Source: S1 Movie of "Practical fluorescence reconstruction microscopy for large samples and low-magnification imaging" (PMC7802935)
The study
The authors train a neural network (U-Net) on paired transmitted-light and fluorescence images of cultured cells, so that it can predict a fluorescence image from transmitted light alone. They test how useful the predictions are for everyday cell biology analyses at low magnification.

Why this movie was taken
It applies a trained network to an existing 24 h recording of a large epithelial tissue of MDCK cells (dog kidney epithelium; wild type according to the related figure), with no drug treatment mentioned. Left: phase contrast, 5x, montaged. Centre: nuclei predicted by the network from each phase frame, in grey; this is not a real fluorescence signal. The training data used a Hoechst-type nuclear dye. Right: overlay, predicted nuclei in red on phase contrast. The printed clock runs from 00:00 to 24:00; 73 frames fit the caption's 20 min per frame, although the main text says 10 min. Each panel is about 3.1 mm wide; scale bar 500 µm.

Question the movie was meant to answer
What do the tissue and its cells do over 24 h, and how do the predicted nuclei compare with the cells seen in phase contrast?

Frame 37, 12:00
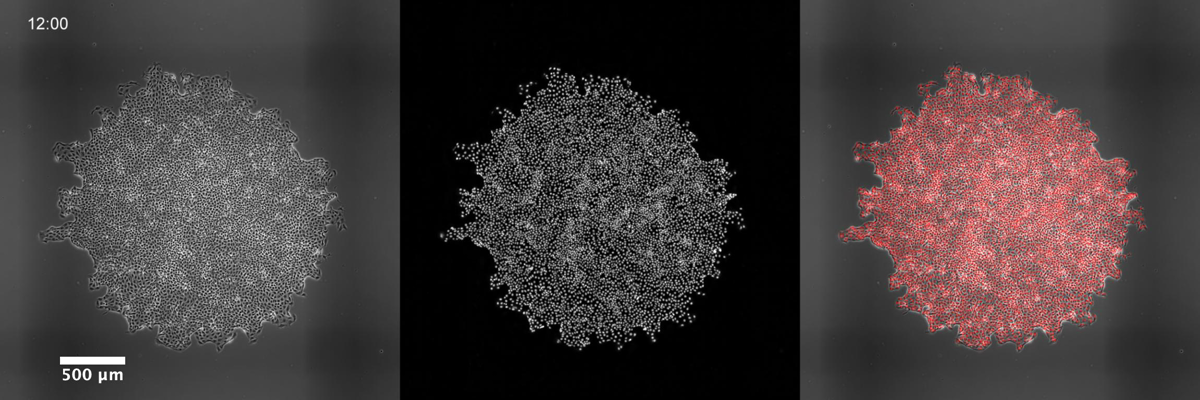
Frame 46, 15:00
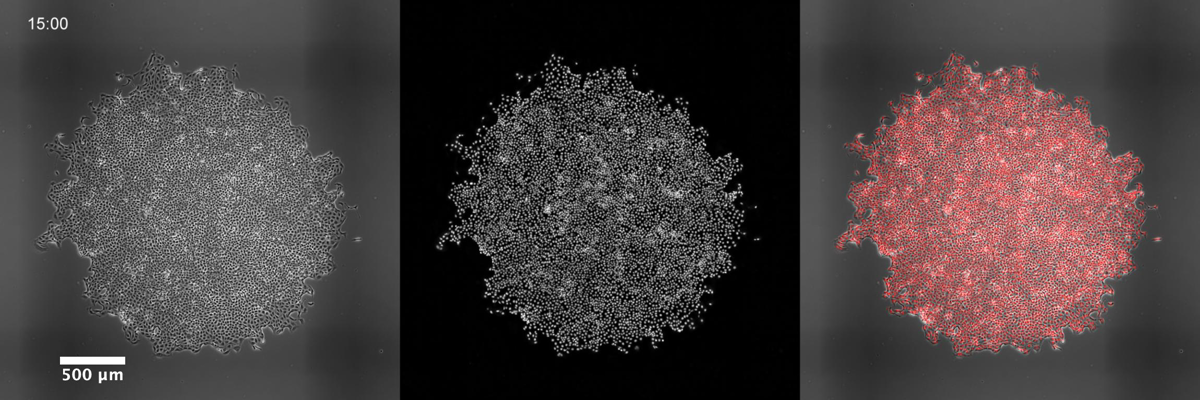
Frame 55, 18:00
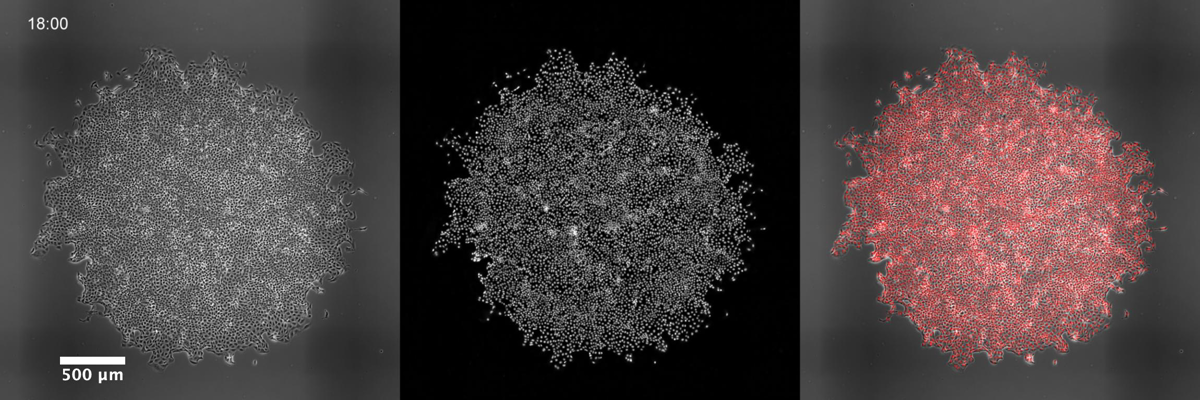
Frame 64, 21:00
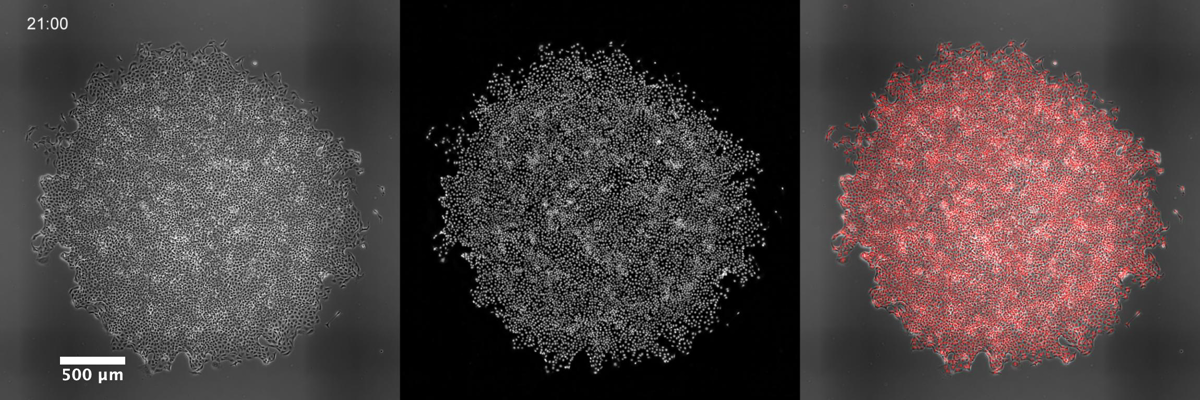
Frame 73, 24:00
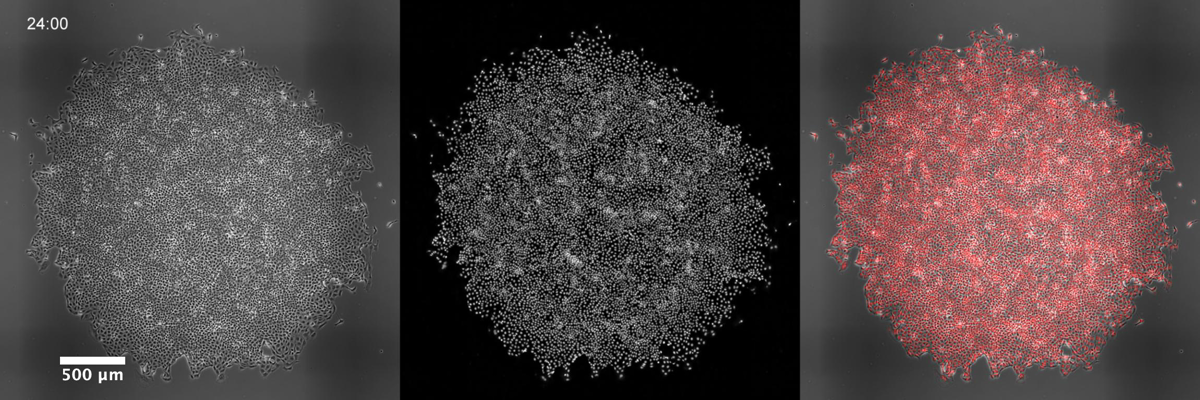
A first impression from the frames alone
Transient roundish patches of missing predicted nuclei inside the confluent sheet. Seen: near 13:40 a small round area loses predicted nuclei; a similar, fainter dark area surrounds a bright spot near 15:40; another, very roughly 100 µm wide, lies near the centre from about 19:40 to 21:00. Phase texture there is also darker, but no bare-substrate hole is evident. Established: confluent MDCK cells pump ions and fluid basally and can lift into fluid-filled domes, which leave the focal plane. Inference: these patches may be short-lived domes, so the tissue would be transporting fluid while it spreads. Alternatives are unusually large flat cells, thinning by local stretch, an extrusion site, or a prediction failure.

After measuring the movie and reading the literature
Patches of the cell sheet stretch, then recoil
In one movie of a spreading kidney-cell sheet, three briefly dark interior patches are not missing cells but places where the cells moved apart for two to three hours and then drew back together, the strongest examples of a loose rhythm of about five and a half hours seen at nearly every interior site sampled.

What cannot be settled comes first: there is one tissue, no height measurement, and no companion movie long enough to test repetition.

Three dim patches appear in the predicted-nuclei panel inside the MDCK sheet near 13:40, 15:40 and 20:00. All three are real: the local signal is at or below the 0.1 percentile of the interior, over about 105-150 µm. But nuclei are not missing. Each patch still holds bright, separate nuclei, further apart, and phase is neither darker nor less sharp there.

Cell motion explains them. In 3 of 3, the neighbourhood flows outward for about two to three hours, is darkest as that flow ends, and then flows back. Phase alone gives the same motion (r=0.94), so the network did not invent it. Two-hour stretch predicts the change in nuclear signal across the interior (r=-0.76). Peak counts do not (r=-0.01); the counter saturates at close packing, so counts support only the strongest events.

The patches are not special. Against surrogates only the last is marginally extreme. They are strong examples of a wider process: of 33 strong dilations, signal fell in 33, then recovered in 32, and 32 contracted two to four hours later. Non-oscillating synthetic fields selected the same way gave 22-70%. At 48 unselected grid sites, 47 show a clear reversal, with a median cycle of 5.7 h. The motion is local: the frame mean carries 1.5% of the variance.

The dome reading is not supported. Over 33 events the outward shift peaks at 108-140 µm, well outside the patch, so a dome pinned at the patch edge is excluded. Against me, a faint denser ring lies at 155-217 µm in 29 of 33; compressed neighbours would give this, but so might the rim of a wider, low blister. The lab's 5x lens is NA 0.16, so absence of blur says little. Published dome cultures were about three days old with migration halted. Cell loss is unlikely, as outward flow comes first and the nuclei return.

Seen: cells spreading apart and drawing back. Inferred: that the sheet stays flat. Untested: the cause.

The source paper shows this tissue at 0, 12 and 24 h only, and I found no mention of pulses. The nearest paper I opened describes averaged waves and vortices in similar discs. Oscillations in such sheets are established, and papers I recall but could not open describe similar pulsations. I judge this an ordinary, clearly measurable case of a known behaviour.

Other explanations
1. Fluid-filled domes. For: patch size, transience; cells in domes are highly stretched (PMC10690596); a weak denser ring at 155-217 µm in 29/33 events, which a dome rim could make. Against: over 33 events the outward shift is largest, 17 µm, at 108-140 µm, outside the patch radius of 50-75 µm, and still 12 µm at 217-264 µm; about 9-11 µm of those outermost values is ordinary sheet expansion (inference from mean divergence 0.03/h), so the real excess ends near 170-217 µm. A dome with a rim fixed at the patch edge is excluded, a much wider low blister is not. The ring is equally expected when neighbours are compressed in-plane. No defocus, but the lab's 5x lens is NA 0.16 (S7), a weak height test. Likelihood 0.08.

2. Prediction failure. For: the network is fallible (PCC 0.73 for 5x MDCK, S1 Table). Against: nuclei are still drawn; phase motion agrees. 0.02 as sole cause.

3. Cell loss or extrusion. For: a bright spot lies beside B in phase. Against: outward flow comes first, and C's count returns in four frames. 0.02; as a trigger of B untested.

4. Seam, illumination, focus or stage jitter. Against: seams elsewhere; frame-mean motion 1.5% of variance. <0.01.

5. Permanently large flat cells. Against: same places dense before and after. 0.01.

6. Random clumping. For: A and B are weak as single-frame minima. Against: coherent flow before and after at 3 of 3.

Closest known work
Nearest opened: PMC7498264 (Heinrich et al. 2020), freely expanding MDCK discs with nuclei from this same tool. Same: tissue type, flow maps. It reports radius-averaged density, inward speed waves at about 90 µm/h, vortices and cell-cycle oscillations. Different: local dilation-recoil pulses with a 5-6 h rhythm are not in the passages read. What is left as new is only that description, in one tissue.

Others opened:
- PMC7314837: MDCK islands; calls swirls and oscillations established and cites Serra-Picamal 2012, Notbohm 2016, Petrolli 2019, Peyret 2019; no pulse map in passages read.
- PMC7892579: ERK-wave model with cell volume and density change in MDCK wounds; travelling waves.
- PMC7075903: theory with longitudinal modes in confluent sheets; recoil and period not checked.
- PMC5688140: velocity waves with density change in tubular MDCK sheets.
- PMC10690596: MDCK domes, the rejected reading.

Recalled, not found, not opened (leads only): Zehnder et al. 2015 on MDCK volume and multicellular density fluctuations; Thiagarajan et al. 2022 on MDCK pulsations of roughly 5 h and 200 µm. If recalled correctly, they already describe essentially this.

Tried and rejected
- First search for low signal picked margin notches; interior mask used after.
- First surrogate run returned nothing; rerun.
- Peak count as a density measure: no relation with strain sheet-wide; saturates.
- Phase darkening and defocus: not found, but no visible dome served as positive control, so this null is weak.
- Earlier statement that there is no denser ring: withdrawn; a weak one exists in 29/33 events.
- The 32% base rate of contraction was not a fair comparison because events were selected; replaced by selected null fields, 22-70%.
- Repeated frames: none among consecutive frames.
- Searches for MDCK pulsation papers failed to return those recalled.

